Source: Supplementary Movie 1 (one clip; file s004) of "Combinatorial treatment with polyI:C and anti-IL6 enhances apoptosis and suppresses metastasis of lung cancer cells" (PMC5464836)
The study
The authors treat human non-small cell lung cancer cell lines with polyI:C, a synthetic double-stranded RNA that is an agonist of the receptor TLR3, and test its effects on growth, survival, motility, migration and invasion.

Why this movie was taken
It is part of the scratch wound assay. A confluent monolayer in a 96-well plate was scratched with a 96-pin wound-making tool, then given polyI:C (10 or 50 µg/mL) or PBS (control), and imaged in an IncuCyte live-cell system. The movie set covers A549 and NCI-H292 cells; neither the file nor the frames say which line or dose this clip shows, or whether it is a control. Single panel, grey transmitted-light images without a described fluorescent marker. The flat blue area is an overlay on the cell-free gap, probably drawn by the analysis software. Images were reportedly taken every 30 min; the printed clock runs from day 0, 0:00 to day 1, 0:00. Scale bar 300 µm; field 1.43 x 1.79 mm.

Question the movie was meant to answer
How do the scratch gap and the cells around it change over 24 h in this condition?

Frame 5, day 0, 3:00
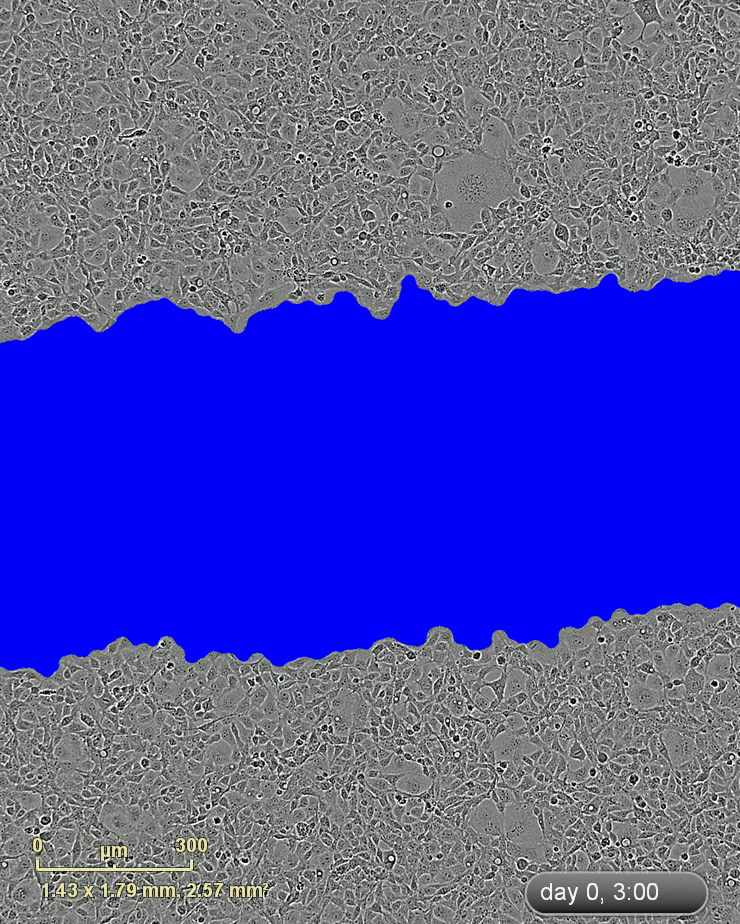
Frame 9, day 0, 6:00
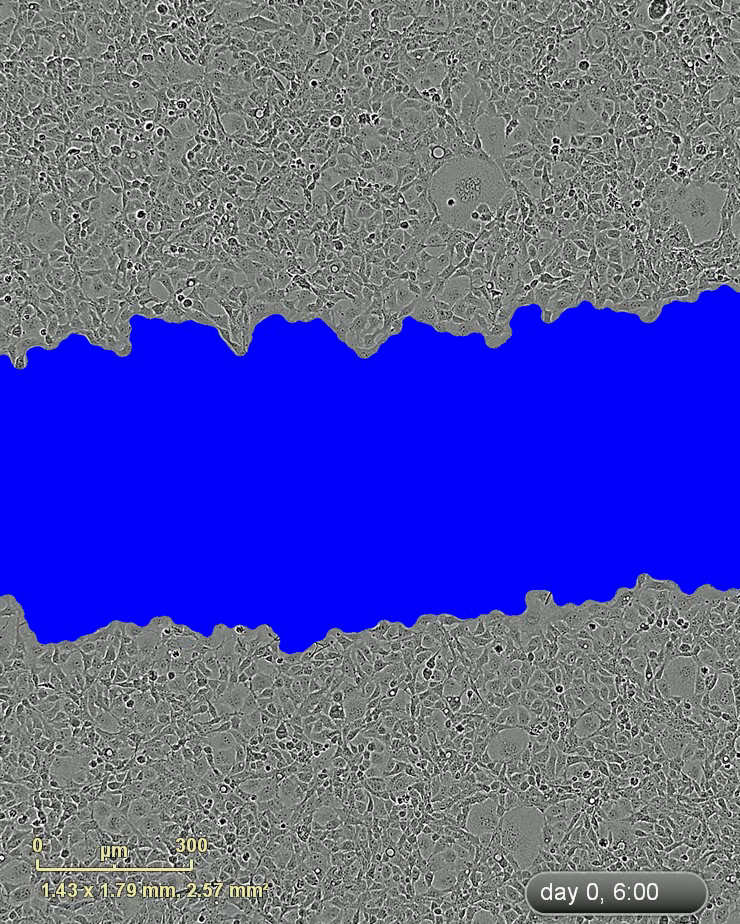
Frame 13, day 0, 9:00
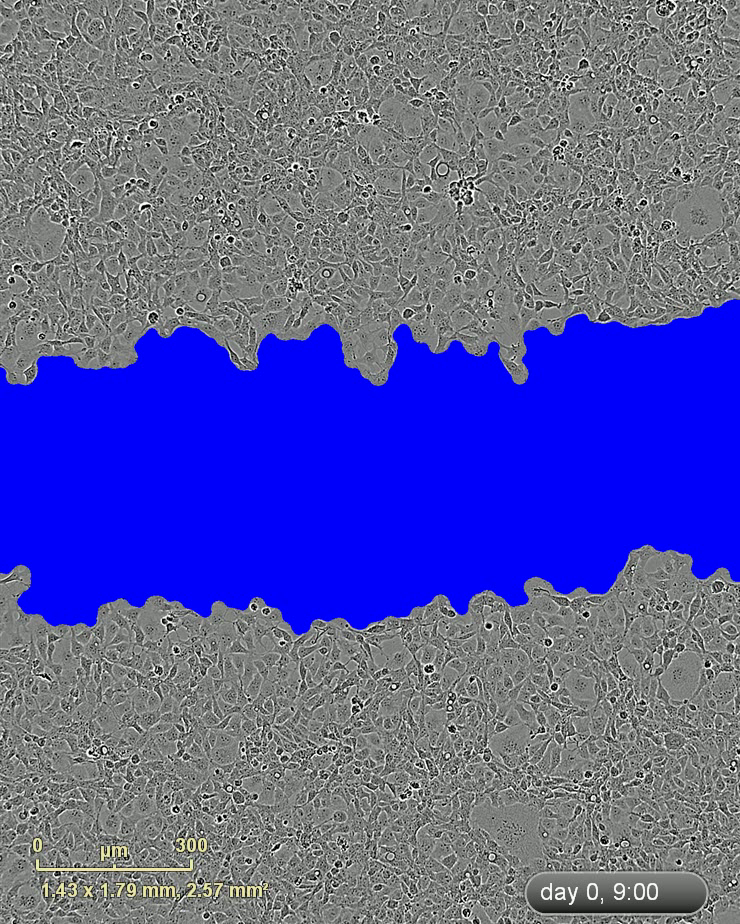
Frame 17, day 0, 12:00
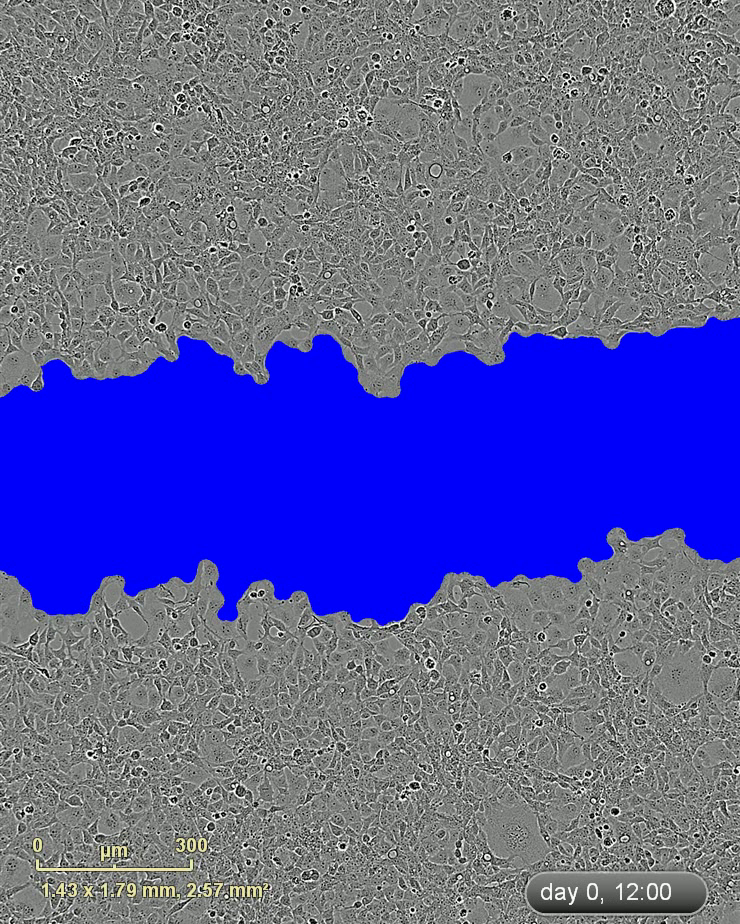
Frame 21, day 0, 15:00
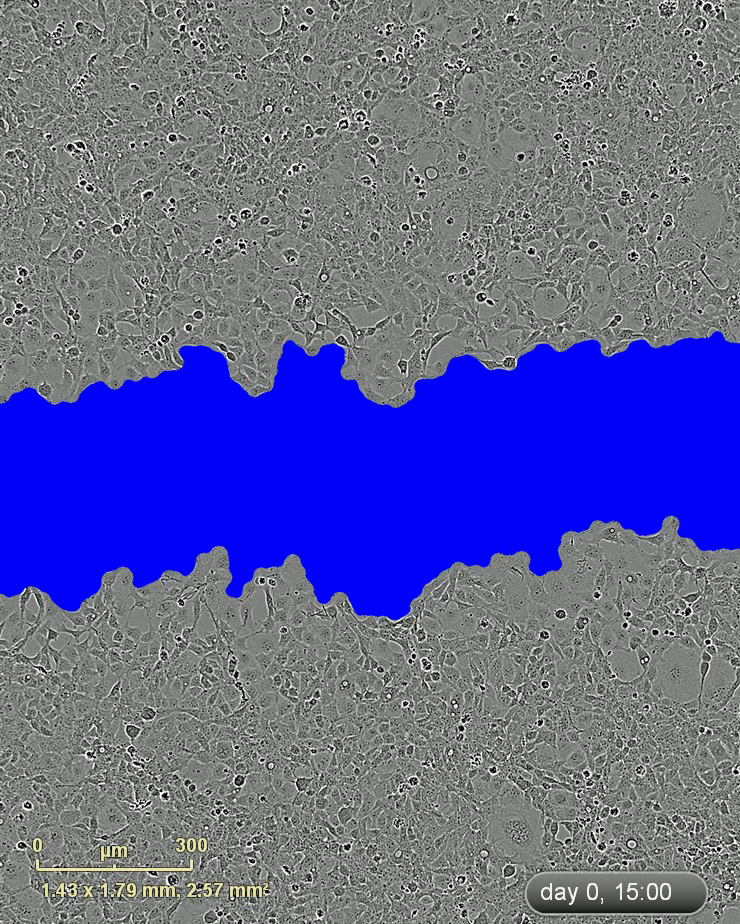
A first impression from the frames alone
A giant multinucleate carcinoma cell rounds up, becomes about ten spheres, and flattens back into the sheet. Frames: the cell is flat and outlined from the start, retracts to a bright body by 7:30, is nearly spherical at 8:15, is a cluster of about ten similar spheres at 9:00, and is replaced by a flat area with many nucleus-like bodies by 12:00. Established: polyploid cells can enter multipolar mitosis, and failed cytokinesis can make daughters re-fuse. Inference: retraction, near-equal spheres and re-spreading in about 5 h fit multipolar mitosis better than apoptosis, whose fragments do not normally re-spread. It is one event, without labels, and neighbours could have covered the site after the fragments cleared.

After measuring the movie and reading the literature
A giant cancer cell rounds, lobes and flattens
In a lung cancer cell sheet, a huge cell with many nuclei rounds up, becomes a cluster of lobes as if dividing many ways at once, and flattens within about three hours, but the movie cannot prove whether the lobes merged again or separated.

What cannot be tested comes first: there is no chromatin, membrane or caspase label, so division, fusion and death cannot be told apart directly, and the dose is unlabelled, so no cause can be assigned.

What is seen is clear. The largest flat multinucleate cell in the upper sheet blurs its nuclear cluster while still spread, retracts on branching fibres by 7:30, is a sphere about 46 µm across at 8:15, a lobed cluster at 9:00, and a flat textured patch by 12:00. Local contrast doubles, then falls towards its start. Drift is about one pixel per frame, so this is not an imaging fault. 'About ten' lobes is an impression; the automatic count failed its control.

Mitosis is the best reading, mainly through neighbours. I found five rounding or mitosis-like events in polyploid cells, four in this clip and one in s003. Two show a branched dark plate, and a third a star-like figure, as a multipolar metaphase would. The target itself shows none, perhaps because frames are 45 min apart. Three events are followed by flat cells at the site; two are not, and remain rounded, vacuolated bodies. So the first reader's argument that spheres speak for mitosis over apoptosis is too strong: lobes occur with both outcomes, and only re-spreading could separate them.

Re-spreading of the same cell is not proven. A dark particle on the giant cell ends up on a flat multinucleate cell at the site, which favours re-merging. But its identity is uncertain at frame 13, it moved some 15 px, neighbours lay beside the sphere, a separate small body persists to frame 19, and the later cell is smaller and lower than the first. In the multi-armed-plate cell, separate-looking cells stand beside a flat giant one afterwards. I put re-merging of most lobes at about one in three, equal to division into separate daughters.

The whole sequence repeats in 0 of 5 other movies; rounding and lobing alone repeat in 1 of 5. The paper's searched text, the supplement text and the scratch figures do not mention giant cells dividing. The kind is known: in chrysotile-treated lung cancer and epithelial cells, multinucleate cells enter multipolar mitosis, split into two to four and often fuse again; multipolar mitosis was also the commonest division mode in paclitaxel-induced giant ovarian cancer cells. What is left as new is the size of this cell, its apparent number of lobes and the two fates. Labelled imaging every 5 min would settle it.

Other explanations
1. Multipolar division into separate daughters, with the later flat cell being one large daughter or a neighbour: about 0.35 (within the 0.7 for mitosis). For: separate bodies in frames 14-19, neighbours already flat beside the sphere. Against: particle position, gradual emergence of a multinucleate cell.
2. Apoptosis with blebbing, remains cleared and the site covered: about 0.2. For: 2 of 5 events rounded and lobed without re-spreading (s003 frames 17-34; main top edge frames 4-24), so lobes alone do not separate mitosis from death; polyI:C raises caspase 3/7 staining in A549 in the paper. Against: no lasting refractile remains at this site, and the cluster flattens gradually.
3. Temporary retraction or blebbing without mitosis: about 0.08. Against: nuclear change in frame 10.
4. Focus, drift or splice artefact: below 0.02.
PolyI:C as the cause: untested, doses unlabelled. Overlay gap closure at 24 h is 64% here, 80% in s002, 73% in s003, compatible with a treated A549 clip but not proof.

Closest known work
Nearest: PMC4891019 (opened, passages). Time-lapse after chrysotile in LC-HK2 lung cancer and RPE-1 cells: multinucleate cells enter multipolar mitosis, divide into 2 to 4 daughters, 'often followed by cell fusion' into bi- or multinucleate cells. Same: the sequence, and lung carcinoma. Left as new: only the size of the cell, the apparent larger number of lobes (not measured), and two fates in these cultures.
PMC5177773 (opened): multipolar mitosis was 53.3% in about 100 paclitaxel-induced giant Hey cells; one gave three multinucleate daughters. Ovarian line.
PMC9957731 (opened): multipolar and restitution endomitosis without cytokinesis, ovarian.
PMC6721694 (opened): heat-induced multipolar division, cytokinesis failure and fusion, MGC-803 and MCF-7.
PMC6199859 (opened): staurosporine-induced A549 giant cells; no such event in the passages read.
PMC8334289 (opened): IncuCyte time-lapse of irradiated 4T1 giant cells, neosis.
PMC3071733 (not opened, search result): fate of chrysotile-induced multipolar mitosis in lung cancer cells.

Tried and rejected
Blob counting of lobes: failed its control. First particle tracker jumped to lobes after frame 12; replaced by a bounded track from frame 13. Radial template search: found the target and the s003 event but missed the top-edge giant, so not used for rates. Flat-area detector missed visible giants in s002, so not used for counts. Three other giant cells sampled every third frame (main x 521, y 825; s002 x 628, y 155; s003 x 478, y 818) showed no rounding. Lobed mass at the s002 edge was lobed from frame 1, origin unknown. Overlay-based '100% closed' for s005-s007 at frame 33 is rejected: in s007 the blue overlay is gone at frame 34 while the gap is still open. My earlier stronger reading of re-merging (0.55) was lowered after the frame-by-frame check.

